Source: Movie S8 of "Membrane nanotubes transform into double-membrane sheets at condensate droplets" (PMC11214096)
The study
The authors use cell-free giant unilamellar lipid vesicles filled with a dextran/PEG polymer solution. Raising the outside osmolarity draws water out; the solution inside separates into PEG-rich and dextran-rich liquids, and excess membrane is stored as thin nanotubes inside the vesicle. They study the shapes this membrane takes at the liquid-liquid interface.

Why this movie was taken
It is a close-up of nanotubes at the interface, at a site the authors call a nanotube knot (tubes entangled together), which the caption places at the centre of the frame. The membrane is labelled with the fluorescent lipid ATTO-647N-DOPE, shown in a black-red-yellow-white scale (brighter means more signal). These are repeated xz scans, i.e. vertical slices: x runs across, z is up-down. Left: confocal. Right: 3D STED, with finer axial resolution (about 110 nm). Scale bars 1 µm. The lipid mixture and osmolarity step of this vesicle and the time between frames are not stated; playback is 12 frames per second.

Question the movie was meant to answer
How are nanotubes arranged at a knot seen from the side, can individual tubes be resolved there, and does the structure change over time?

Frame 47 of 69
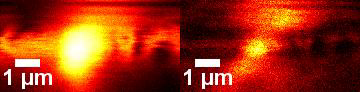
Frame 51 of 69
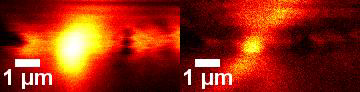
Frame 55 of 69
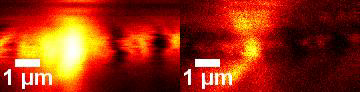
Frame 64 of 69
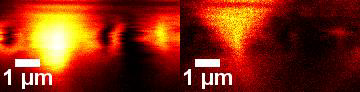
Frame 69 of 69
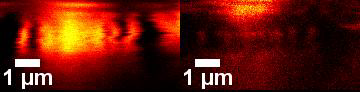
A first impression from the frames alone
Zigzag patches may be built-in kymographs of single tubes, with neighbours bending together. Frames 49, 53, 57, 65, 67 and 69 show upright confocal patches that kink, slant or hook, while matching STED spots are axially much shorter. Confocal blurs a tube over about a micrometre in z and the rows are probably scanned one after another, so each row would sample the tube's x position at a later moment. Inference: the kinks then give tube motion faster than the frame rate. In frames 49 and 53 adjacent patches and the gap between them appear to bend in a similar way, which would mean neighbouring tubes move collectively, through shared flow in the interface or physical links, rather than independently. Shared vibration is the main alternative; the knot's edge is an internal control, although its blur may hide small shifts.

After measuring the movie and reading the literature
Zigzag patches probably record nanotubes moving during scans
The bent patches beside the knot are real (74 of 82 bend more than noise allows) and are probably thin membrane tubes shifting sideways by about 50 nanometres while each picture is scanned line by line, but neighbouring tubes bent strongly together in only 2 of 12 pairs.

Three tests the idea needs cannot be run here. The line time and row order are not published, there is no fixed bead, and there is no fast volume scan. The cause given below is therefore an inference.

What is seen: beside the knot, nanotubes on the liquid-liquid interface cross the vertical plane and appear in confocal as upright patches that kink, slant or hook. Of 82 patches found in 44 frames, 74 bend more than straight patches with matched noise, including 32 of 39 before frame 49. The STED spot is much shorter than the patch in 78 of 82, with median lengths of 0.40 and 1.0 µm. The bend beyond tracker noise is about 46 nm. The STED channel bends the same way on average (mean r 0.37 against 0.01±0.05 shuffled), though in only 65 of 82 patches is the correlation positive.

The best explanation is that tubes shift sideways while rows are recorded in turn, so each blurred column is a short record of position against time. Bending is equal inside and beyond the short STED spot (1.23 and 1.20 px), and shapes are not repeated. Other movies from the group show the abrupt breaks of sequential scanning. A static bend or stacked tubes remain possible, because channel agreement fits them too and outer rows are dimmer.

Do neighbours move together? Mostly not. The frames named by the first reader disagree: r is 0.81 in frame 53, 0.22 in frame 49 and -0.35 in frame 57. Only 2 of 12 adjacent pairs exceed 0.8, and 4 are below zero. The mean at 0.6-0.9 µm, 0.25, has p=0.03 and would not survive correction for the distances tried; wider spacings give zero or negative values. The two strong pairs exceed chance and simulated crosstalk, so coupling of particular tubes is possible, but its cause is untested. 

Shared vibration above about 20 nm is disfavoured, since 1 px of added jitter would have raised distant correlations to about 0.3 against about 0.1 seen; a smaller part is possible.

The source paper says the structures are mobile, that confocal stretches tubes in z, and that movement distorts scans. Its Figures 1, 2, 4 and 5 show no zigzags or neighbour measurement. Reading motion from row distortion is established, as are undulating vesicle tubes. What is left is a measured kink size and two co-bending pairs: a largely ordinary scan effect.

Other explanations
(a) Shared vibration of stage, scanner or vesicle as main cause: about 0.05. Adding 1 px of shared jitter gave row correlations of about 0.3 at 2.4-4.3 µm and 2 px about 0.5; the real movie gives 0.07-0.12±0.05-0.09. A shared part below about 0.5 px (20 nm) is not excluded. In frame 53 the knot's right and left edges correlate in opposite directions (-0.75, +0.74), a width or brightness change and not a rigid shift. In other frames the saturated edge was too unstable as a control. 
(b) Static 3D bend, tilt, or tubes stacked in z: about 0.13. It also predicts channel agreement. Against: short STED spots in 78 of 82 and equal bending beyond them. Not excluded without raw timing or a fast volume scan; faint stacked tubes missed by STED would mimic it. 
(c) Fixed focus aberration: under 0.01 (0.5% of variance). 
(d) Noise or compression: explains fine jaggedness and perhaps the 8 of 82 within the noise limit, but not the other 74. 
(e) Crosstalk as source of co-bending: patch-gap correlations (mean 0.52) are inflated because they share an edge and were dropped. Ridge-to-ridge simulations of independent tubes gave mean r -0.16 to 0.02 and 0.3-1% above 0.8.

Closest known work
Nearest for the effect: PMC13289718 (opened, passages): sequential rows turn motion into shape distortion, from which motion can be recovered. Same principle; different instrument and samples. 
Nearest for the system: PMC11214096 (source, opened): mobile tubes, axial stretching and scan-motion artefacts stated; the zigzags and neighbours not measured. PMC6465328 (opened, passages): vesicle nanotubes undergo strong thermally excited undulations when not adhering, and adhere to the liquid-liquid interface under partial wetting; no row-resolved motion in the passages read. 
PMC5705721 (opened, passages): transverse fluctuations of ER tubules, tracked over time and not within a frame. 
PMC3896385 (opened, passages): correlated diffusion of colloids near an oil-water interface; spheres, not tubes. 
PMC4956757 (abstract only): protein-coated vesicle nanotubes. 
Left as new: only the row-resolved kink size in this movie (about 46 nm excess) and a tentative co-bending of 2 of 12 adjacent pairs.

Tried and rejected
1. First window-based row correlation gave 0.13 or less everywhere and had no positive control; repeated on strong gradients with injected jitter. There the real values at 0.5 µm (0.31-0.48) mostly reflect adjacent windows sharing one tube and were not counted as coupling. 
2. Frames 2-46 gave 0.03±0.03 at 1.0 µm, against coupling there. 
3. The same measure on S7 gave no neighbour correlation; no positive control and confounded by tube shape, so it counts neither way. 
4. Patch-gap correlations replaced by ridge-to-ridge pairs. 
5. Knot edge as vibration control: unstable in frames 66, 68, 69 (sd up to 6.9 px); used only for frame 53. 
6. Searches for row-resolved tube motion in vesicles found none, limited to open titles and abstracts.

